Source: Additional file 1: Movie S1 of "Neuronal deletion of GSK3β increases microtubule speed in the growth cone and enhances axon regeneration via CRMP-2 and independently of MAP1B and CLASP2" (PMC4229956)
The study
The authors compare dorsal root ganglion (DRG) sensory neurons from uninjured animals with "conditioned" neurons, whose sciatic nerve was cut one week before the ganglia were removed, and test what the kinase GSK3β and its substrates, including the microtubule-related protein CRMP-2, do in axon growth.

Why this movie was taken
It records growing microtubule ends in cultured adult rat DRG neurons. Neurons were transfected with EB3-GFP (green), which accumulates at the tips of polymerizing microtubules, and plated for 12 h on polylysine-laminin. Three panels side by side, labelled in the frames: Naive (left), CL (conditioned, middle), CL+T514D-CRMP2 (right; conditioned neuron also expressing CRMP-2 with threonine 514 changed to mimic phosphorylation). Spinning disk confocal, 37°C, one frame every 2 s, 200 s in total, played 30x faster. Scale bar 5 µm.

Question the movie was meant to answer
How do microtubule ends move near the end of the axon in each of the three conditions, and do the conditions differ?

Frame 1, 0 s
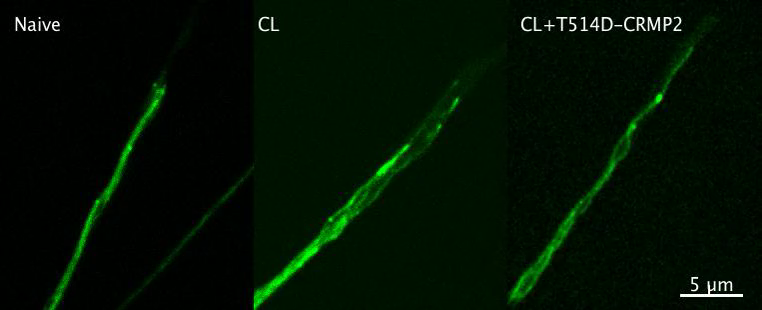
Each panel shows the distal axon of a regrowing adult sensory neuron, where a bundle of microtubules carries cargo outward and supports the advancing tip. Axonal microtubules mostly point their plus ends toward the tip. They grow by adding GTP-tubulin there, and EB3 binds this fresh cap, so a growing end should appear as a short moving comet that fades when growth stops. CRMP-2 binds tubulin and promotes assembly. In other work, GSK3β phosphorylation at T514, after priming by another kinase, weakens that binding [PMC5016931], so the T514D mimic tests whether keeping CRMP-2 in this state alters the microtubule ends of a conditioned neuron.

At the start, EB3-GFP marks continuous shafts as well as spots, probably because the expressed protein also decorates the microtubule lattice, so only movement will identify growing ends. The naive axon holds its microtubules in a tight bundle that ends abruptly, with only faint signal beyond. In the conditioned axon the bundle splays into several strands, and short, bright, comet-like streaks lie ahead of it, suggesting ends entering the distal region. The T514D axon has a thin bundle that separates into small loops, with a bright spot on it and a dimmer strand running nearly 5 µm farther. One frame cannot show rate or direction, and these are single axons.

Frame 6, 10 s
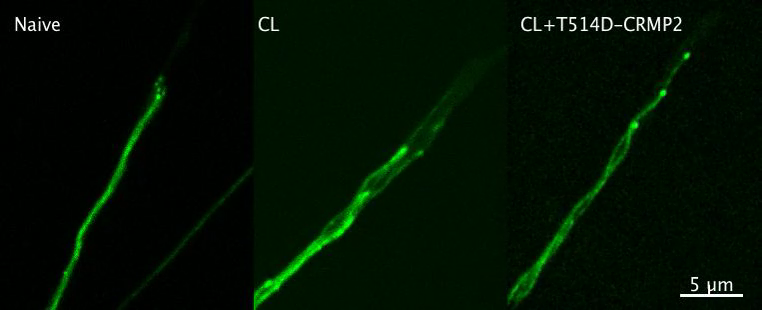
The conditioned axon's microtubule ends switch between growth, pause and loss. Its foremost EB3 streak advances about 0.4 µm by 2 s, then shortens by about 1 µm and fades by 8-10 s. That end probably stopped polymerizing and lost its GTP cap, though drifting out of focus could also dim it. So my earlier reading of ends entering the distal region does not hold for long here. Farther back, a bright patch creeps about 1 µm toward the tip, roughly 0.1 µm/s, a plausible growth rate. Another moves forward, then stops where a strand already ended, and a spot appears on the neighbouring strand. The strands also bow apart and rejoin, so bending or sliding may add to the movement.

The naive ends flicker as a tight cluster at the bundle's end with little net advance, as if growth is held there. In the T514D axon, the bright end on the bundle already creeps forward about 0.6 µm, near 0.06 µm/s, so this end is growing slowly. A second bright spot nearly 4 µm behind it hardly moves, and the most distal strand shortens by almost 1 µm before a spot lights at its end, consistent with loss and regain of a cap. Ten seconds cannot establish a difference between conditions.

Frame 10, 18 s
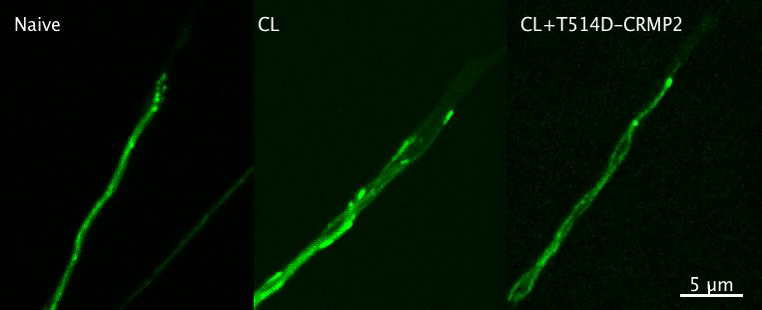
In the conditioned axon, growth resumes at the front from a different microtubule end. About 2 µm behind the place where the foremost streak was lost, a spot that had been dim moves up, brightens into an EB3 comet by 14 s and advances about 0.7 µm by 18 s. A second end behind the lost one fits best, as the faint spot was already there while the first still shone; the first could only be the same end if it had shrunk that far and been rescued. Its neighbours disagree: one strand end seems to retreat about 1 µm, a patch farther back creeps forward then fades, and a new comet lights up beside it. So individual ends switch independently, as dynamic instability predicts.

In the T514D axon, the most distal strand dims at 14 s and by 16-20 s has drawn back to the next end, fast enough for catastrophe. That next EB3 spot meanwhile advances about 1 µm, continuing its slow growth, and becomes the front.

The naive axon's foremost puncta hold position while the bright bundle behind them recedes slightly, leaving them strung out without net advance.

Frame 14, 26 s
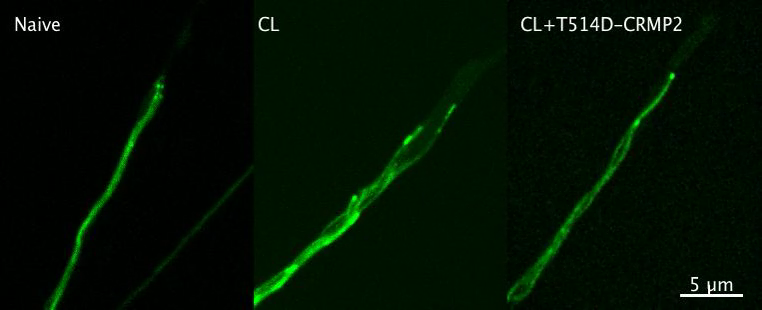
In the conditioned axon, growing ends start and fail in a staggered way within the splayed bundle. By 20-22 s, three EB3 spots sit about 1 µm apart, with another ahead on a neighbouring strand. That leading spot appears behind one that has just vanished, moves about 0.6 µm in 4 s, then fades by 26 s. Of the row, one spot creeps forward about 0.6 µm and persists, while the other two fade. These spots probably mark separate plus ends gaining and losing caps, although crossing strands could concentrate signal too. One strand stays nearly still, then extends about 0.7 µm between 22 and 24 s and stops. The foremost comet gains about 0.6 µm while thinning and dimming, so its growth is probably faltering.

The T514D axon's leading spot also advances about 0.6 µm, so its ends still grow in this window. In the naive axon, the bundle end regains about 1 µm while the foremost puncta slip back slightly, so the earlier recession was reversible.

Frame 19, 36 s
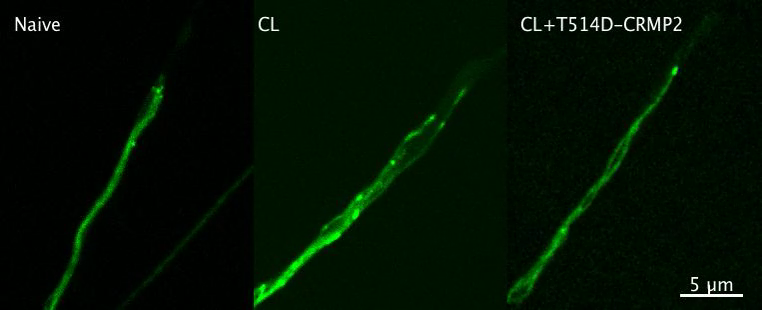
In the conditioned axon, the leading microtubule ends now sustain growth. The foremost EB3 comet brightens at 28-30 s and advances about 1.5 µm by 36 s, near 0.15 µm/s, so I was wrong that its growth was faltering. It dims again at the end while still extended, so brightness alone is a poor guide to whether this end is growing. On the neighbouring strand, the tip extends about 1 µm, while the bright patch behind it creeps forward, then stretches and fades. Other ends wait: the spot trailing the foremost comet lights up, then hardly moves, and another flickers where strands converge, consistent with a paused end or overlapping microtubules.

The T514D axon's leading end slows to about 0.05 µm/s and gains about 0.5 µm, extending an almost unbroken run of some 2.5 µm since the start. The naive puncta flicker without clear advance, and the foremost fades by 36 s. In this window, distal growth is sustained in both the conditioned and the T514D axon, but is about three times faster in the conditioned one; each condition is still one axon.

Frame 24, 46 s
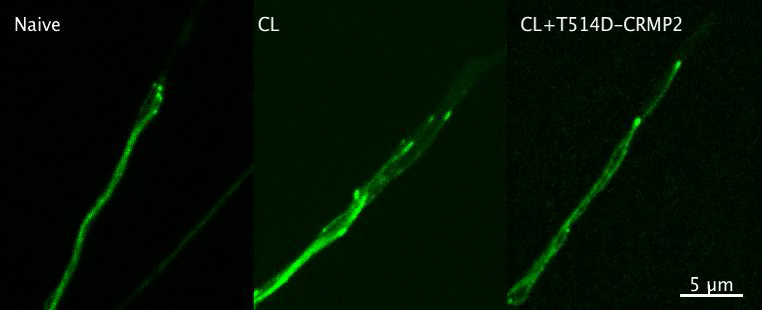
In the conditioned axon, the foremost microtubule end probably undergoes catastrophe while ends behind it start growing. Its EB3 comet fades at 38 s and is gone by 40 s, so the dimming I discounted at 36 s probably did herald loss of its cap, although defocus is possible. The spot waiting behind it then brightens and advances about 0.9 µm from 40 to 46 s, near 0.15 µm/s, so that end was probably paused. Deeper in the splayed bundle, another spot stretches into a comet and its front gains nearly 2 µm, whereas the neighbouring strand's tip stalls and dims. The distal axon is thus resupplied as ends fail.

The T514D axon's leading end creeps on about 0.6 µm. The second spot, over 5 µm behind it, has sat near the same place since the start; it dims briefly at 36 s, relights, and begins to edge forward after 44 s as the shaft between the two dims. It therefore looks like a long-paused end resuming growth.

In the naive axon, the bundle recedes and loosens slightly behind its puncta, which stay put.

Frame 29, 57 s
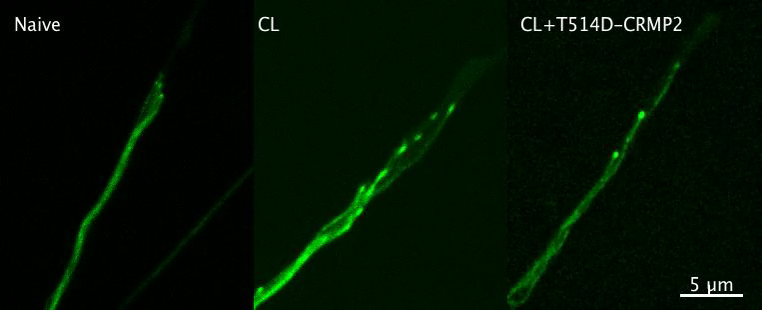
The conditioned axon keeps sending new microtubule ends out of its dense bundle. One EB3 comet leaves the bright strand and travels about 2.5 µm, averaging a little over 0.2 µm/s and slowing after 53 s; by 57 s it is nearly separate from the shaft. This is probably persistent polymerization along existing tracks, though sliding could add to it. The long comet ahead of it behaves differently: its front stops at about 48 s and dims, a bright patch stays put behind, and a spot relights near the old front by 55 s. That suggests a paused end regaining its cap, or two overlapping ends. The foremost bright end dims, recovers and gains only about 0.7 µm; a much fainter patch about 2 µm ahead of it appears at 48-53 s and is lost.

The T514D axon's leading end stops at about 50 s and dims, ending its slow run. The second end moves forward about 0.7 µm, so its long pause is over and growth passes to it. A third lights up nearly 4 µm farther back at 53-55 s and stays there.

The naive puncta mostly hold and dim, until a faint one appears about 0.7 µm ahead at 55 s.

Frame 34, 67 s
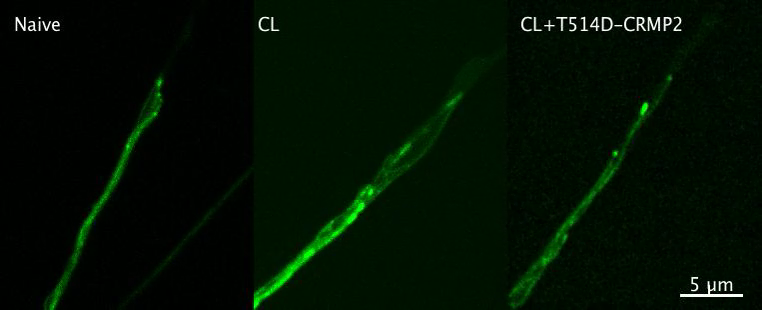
The conditioned axon's two leading microtubule ends keep growing while ends behind them stall. The spot that relit near the old front advances about 1.5 µm between 57 and 63 s, roughly 0.25 µm/s, which favours my reading of an end that regained its cap. It closes on the foremost end, which itself gains about 1 µm by 65 s. The two EB3 signals then merge and dim, which could mean shrinking caps or defocus. The comet that had just left the bundle hardly advances, the patch ahead of it fades, and EB3 patches brighten at the bundle's exit with little movement.

In the T514D axon, the leading spot vanishes by 59 s and the dim shaft behind it draws back about 1.2 µm by 61-63 s; a spot then lights at that shortened end at 65 s. Catastrophe, shortening and at least brief rescue fit this better than defocus or a second end. The end behind gains about 0.8 µm, steadily; the third dims, then relights in place, a paused end.

The naive leading spot creeps about 0.3 µm and the bundle end stays where it was, so the faint spot ahead began no sustained growth. A new shaft spot also stays put.

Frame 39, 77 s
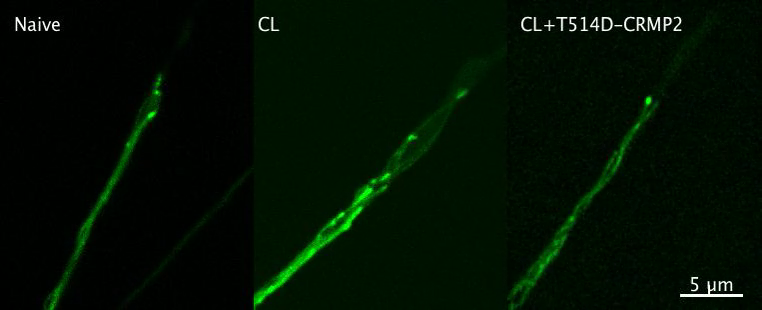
The conditioned axon feeds several microtubule ends forward from where its dense bundle opens, while the leading ones wait. One EB3 patch that was stuck there at 67 s advances about 0.9 µm between 69 and 73 s, roughly 0.2 µm/s, then fades; a second comet appears beside it at 75 s and moves on about 0.5 µm. Farther back, a side-strand end creeps about 0.6 µm. Ahead, a spot lights up nearly 1 µm beyond a streak by 69 s, then holds its place until the end behind catches up and they merge. That looks like a growth burst followed by a pause, perhaps at a crossing point. The foremost end dims, then relights almost in place, so its earlier fading did not lead to visible shortening.

In the T514D axon, the rescue fails: the leading spot is lost at 69 s and its strand draws back about 2 µm by 77 s, near 0.2 µm/s, so real depolymerization shortens the front. The second end gains only about 0.7 µm but has now become the most distal. The third blinks off and on at the same site, as a paused end would.

The naive puncta flicker and regroup without sustained advance, though a spot lights at the bundle end from 75 s.

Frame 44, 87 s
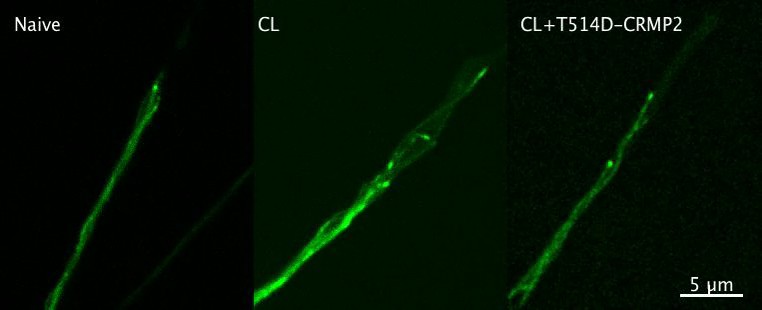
The conditioned axon's foremost microtubule end grows persistently again. Its EB3 comet relights, lengthens and advances about 2 µm or slightly more, fastest at first and then near 0.2 µm/s, so the pause at 77 s ended in renewed polymerization. Behind it, the end that had waited at the apparent crossing point turns and moves about 1 µm sideways, bridging toward the opposite strand. It probably grew across while bending, although the strand it follows may also have shifted. That opposite strand kinks outward, and a spot lights at the bend by 83 s; a second stalled end or local buckling would fit. At the bundle exit, one end creeps forward about 1 µm while others light up and fade.

The T514D axon's leading end gains only about 0.4 µm as it dims. Beside it, the shortening strand loses another 1.5 µm. A spot lights at 85 s over 6 µm behind the front, nearly 1 µm short of where the third spot had stood, so that end either shortened before being rescued or is a different one.

In the naive axon, the bundle-end spot creeps forward about 0.5 µm by 85 s, near 0.06 µm/s, a slow growing end. It and the leading puncta dim together at 85 s, which suggests a focus shift.

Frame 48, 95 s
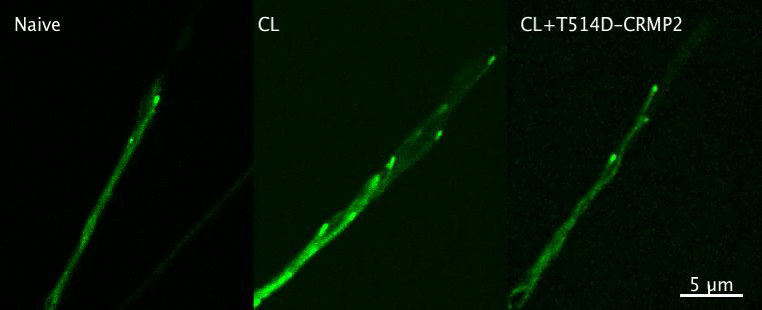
The conditioned axon's crossing microtubule end fails to hold its bridge: its EB3 streak reaches the kinked opposite strand by 89 s, draws back and dims by 91 s, and is gone by 93 s. A spot at the kink then brightens and creeps forward about 0.6 µm as that strand straightens. Catastrophe of the bridge beside a rescued second end would fit, as would one end that reached the strand and turned along it. Farther out, a faint new end appears ahead of the bridge at 91 s and advances about 1 µm by 95 s. The foremost end slows until 89-91 s, then gains over 1 µm within about 4 s, ending a run of more than 7 µm since 40 s, although two ends met on that track at 63-67 s. At the bundle exit, one end advances about 0.6 µm while its neighbour does nearly the same, then vanishes by 95 s.

The T514D axon's leading end brightens and creeps about 0.7 µm, near 0.1 µm/s. The rear end also grows about 0.5 µm. Another spot lights at 93 s where the shortened strand now ends, a brief attempt at rescue.

In the naive axon, the leading spot fades by 91 s, while the bundle-end spot behind it brightens and moves on about 0.7 µm, near 0.08 µm/s, so an end in this bundle is growing.

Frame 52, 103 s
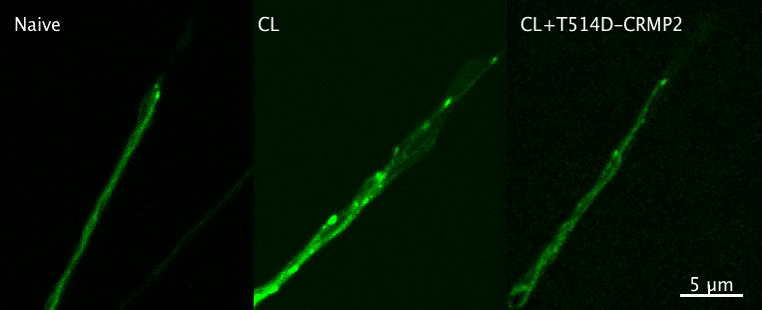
In the conditioned axon, growth shifts between strands as one microtubule end fails and others advance. The end that crept along the kinked strand pauses, then loses its EB3 signal between 99 and 101 s, abruptly enough for catastrophe. On the opposite strand, a dim end brightens and gains about 0.7 µm by 101 s, and a faint spot behind it moves similarly. At the bundle exit, one comet gains about 0.7 µm while thinning and dimming, so its cap may be shrinking. Farther back, a compact side-strand comet grows steadily by about 1 µm, near 0.12 µm/s. The foremost end dims and nearly stops.

The T514D axon's leading end also advances steadily, about 0.9 µm at 0.11 µm/s, while its signal fades. This end has now run almost 4 µm since 46 s with hardly a break, so the mimic does not abolish sustained distal growth here. Its rear end creeps about 0.4 µm and dims.

The naive bundle-end spot gains only about 0.3 µm and slows as it nears the bundle's tip, about 1.6 µm beyond where it stood at 77 s; faint puncta ahead flicker without sustained advance.

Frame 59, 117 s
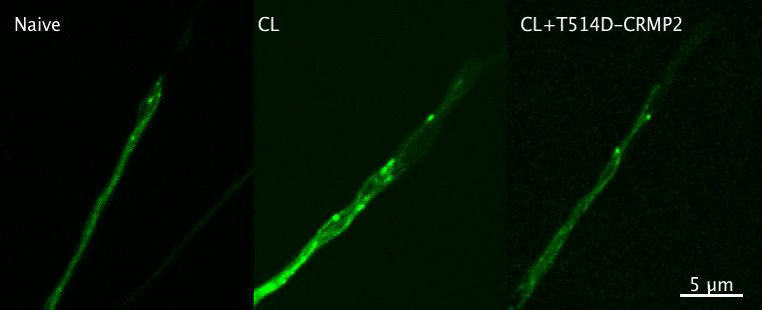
The conditioned axon loses its foremost microtubule end while ends further back keep growing. The leading EB3 spot fades at 105 s without moving forward, and by 107-109 s its dim shaft has drawn back well over 1 µm as well, which favours catastrophe and real shortening over defocus. The next end seems to continue for about 1.6 µm, near 0.12 µm/s, as its comet dims, unless the faint signal ahead is a different end. Behind it, an end that had stopped brightens and gains about 0.7 µm. At the bundle exit, one end advances about 1.4 µm and its neighbour half that, whereas the side-strand comet stalls, stretches, then shrinks to a spot.

In the T514D axon, the leading end's steady growth stops: its spot dims and its shaft retreats about 0.7 µm around 109 s. Behind it, the strand that shortened earlier is rescued: a spot lights at its end at 109 s and gains about 0.5 µm. The rear end dims along with the rest of this axon at 105-107 s, then shines again and creeps on about 0.3 µm, so it is slow but not held at a fixed site.

The naive bundle end loosens into puncta, and a shaft spot flickers in place; neither shows sustained advance.

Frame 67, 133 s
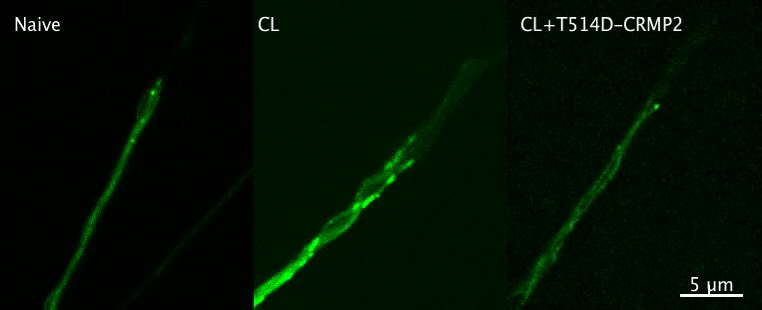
The conditioned axon loses its front end again, but behind it several microtubules grow at once along parallel strands. The most distal bright EB3 spot creeps about 0.6 µm while dimming and is gone by 129 s; a much fainter end some 4 µm ahead moves on about 1 µm and is lost by 133 s. At the bundle exit, the leading comet covers about 2.5 µm at 0.15 µm/s, with two more advancing behind it on the same track, and a neighbouring end gains about 1.5 µm after 125 s. The side-strand end, which had stalled, resumes and gains about 1.4 µm up to where the strands converge. The spot waiting there then moves off after 127 s, as a second comet appears over 1 µm ahead of it, too far to be the same end. Such convoys probably combine persistent growth with release from a shared pause site.

The T514D axon's main end creeps about 1.1 µm, near 0.07 µm/s. One ahead brightens, then vanishes after 125 s, and its shaft draws back about 1.5 µm by 133 s, consistent with catastrophe and shortening. The rear end creeps about 0.3 µm; it fades at 131-133 s together with the whole axon, which suggests defocus.

Naive puncta light up and fade without sustained advance.

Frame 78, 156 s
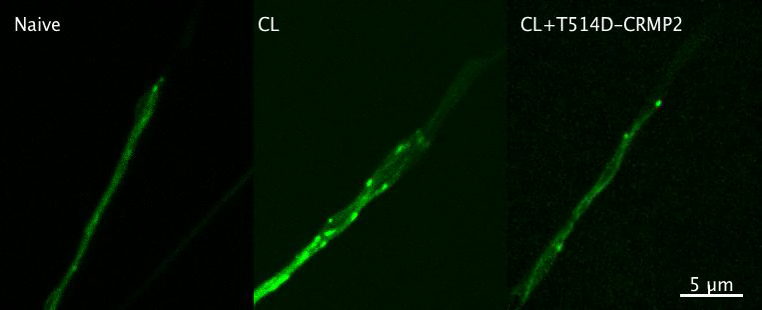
The conditioned axon's front microtubule ends stop or fail, and new ones light up deeper in the bundle. The convoy slows at the bundle's exit: one EB3 spot gains only about 0.4 µm from 137 to 147 s and about 0.6 µm after that, which suggests near-pausing there. Ahead of it, a comet on the same side gains about 0.7 µm and is lost between 147 and 152 s, consistent with catastrophe. The foremost end creeps about 1 µm, near 0.07 µm/s, then dims. By 156 s, ends lie along both strands, one exactly where a side-strand spot stood at 133 s, perhaps a shared pause site.

The T514D axon's leading spot is lost by 137 s and its strand draws back about 0.9 µm, waits, then relights at that shortened end at 145 s and regrows at about 0.06 µm/s, consistent with catastrophe and rescue. The strand beside it keeps shortening until 141 s, and a spot lights at its end only briefly, at 147-149 s. The rear end, now nearly 4 µm behind the front, grows steadily by about 1 µm, near 0.05 µm/s.

The naive leading spot shifts about 0.3 µm and slips back, so its bundle end still makes no net progress.

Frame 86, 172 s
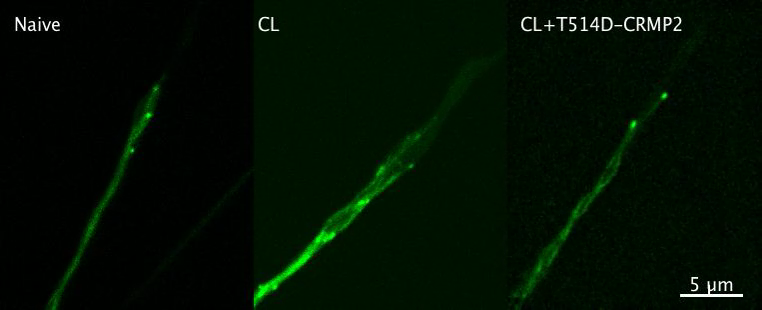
The conditioned axon's growing front falls back again, but ends on both strands behind it keep adding tubulin. The foremost EB3 pair vanishes between 158 and 162 s, consistent with catastrophe. The comet behind it gains about 1.2 µm at 0.09 µm/s, then dims. One strand's end fades at 164 s, relights farther on and gains about 1.4 µm overall. The opposite strand's end advances about 0.8 µm before fading, while a spot about 2 µm ahead lights by 162 s, dims and relights in place, more like a paused end than the same one. Another end creeps into the strands' convergence and slows there beside a second spot, strengthening the shared pause-site idea.

The T514D axon's two distal ends both creep forward, by about 0.8 and 1.1 µm and mostly after 166 s; its rear spot is lost.

In the naive axon, the faint front spot fades. A spot lights over 2 µm behind the tip and creeps about 0.4 µm; another, farther back, stays put.

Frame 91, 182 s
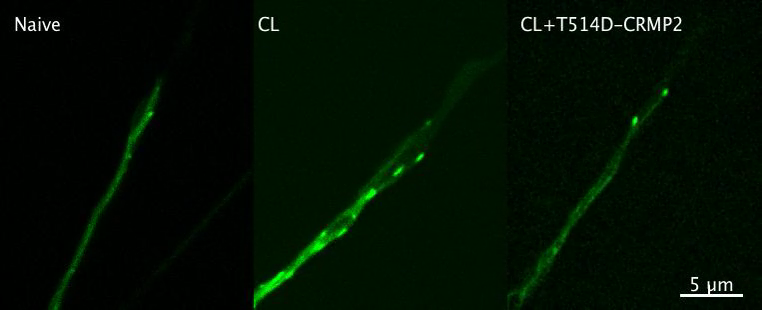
The conditioned axon rebuilds its growing front within seconds, as ends on both strands extend together. Its foremost faint end brightens and advances about 1 µm by 176 s, near 0.25 µm/s, then almost stops and dims. On the opposite strand, the leading EB3 spot dims, relights and gains about 1 µm overall, while a second lights up behind it at 178 s and lengthens into a comet, probably regaining its cap. Another strand's comet disappears between 174 and 176 s, abruptly enough for catastrophe. Ends also creep through the strands' convergence, about 0.9 µm by 180 s, so that site slows growth without blocking it. A bundle-exit patch stretches forward about 1 µm, then holds.

The T514D axon's two distal ends gain only about 0.35 µm each. Both dim together at 176 s and relight in place, which suggests a focus shift; some blinking I attributed to caps may be the same.

The naive puncta fade around one that barely moves.

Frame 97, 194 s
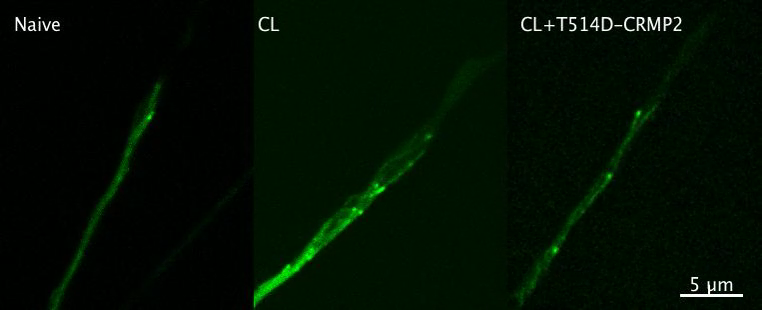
The conditioned axon's distal growth falters again. Its foremost end and the leading comet on the opposite strand each gain about 0.5 µm by 186 s, but at 188 s the foremost EB3 spot is gone, another sits about 1.6 µm behind it and stays put, and the comet dims to a faint strand. Catastrophe with rescue would fit, as would a second end; a focus shift may contribute, since strands become clearer as comets fade. The trailing comet gains about 0.8 µm while dimming. The end at the bundle's exit advances almost 1 µm by 190 s, then stops, and two spots stand there by 194 s, perhaps ends queuing where strands converge.

In the T514D axon, the leading end dims and draws back about 1.5 µm between 186 and 194 s, stepwise, which favours real shortening. The end behind creeps forward about 0.6 µm, while spots light farther back, one near where a shaft patch stood at 182 s.

The naive spot fades and relights without advance.

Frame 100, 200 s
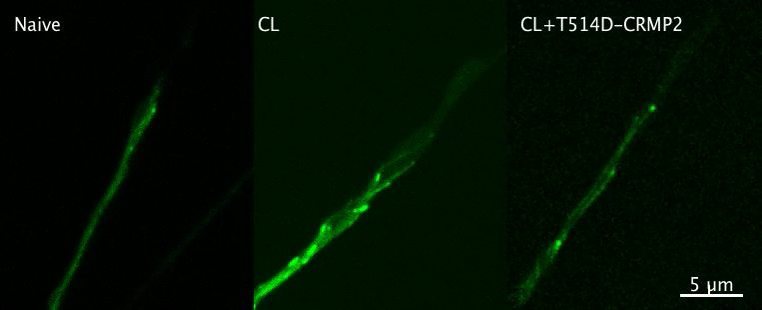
The conditioned axon ends the recording by refilling from behind: its distal EB3 signals fade without advancing, while ends at the convergence and the bundle's exit each gain about 0.6-0.8 µm. The paired exit spots fuse into one moving comet, suggesting release from the pause. A spot nearly 1 µm ahead lights at 196 s and is lost by 198 s. A side strand bows outward where EB3 brightens, perhaps an end pushing against resistance.

The T514D axon's shortened strand draws back a further 0.4 µm and stops by 196-198 s, and a bright EB3 spot lights exactly at its end at 200 s, as expected if shortening gave way to rescue. On the neighbouring strand, about 1 µm behind, the other end loses its spot at 198 s. Its rear end gains about 0.6 µm.

A naive spot advances about 0.7 µm, near 0.12 µm/s, unless a second end lit ahead of it; it stays behind the bundle's tip.

Across 200 s, the conditioned axon shows the most numerous, fastest and farthest-running ends. The T514D axon has fewer and slower ends, though some run for 3-4 µm before shortening. Naive ends creep at most about 2 µm and stop at the bundle's tip. With one axon each, the mimic's effect remains suggestive.

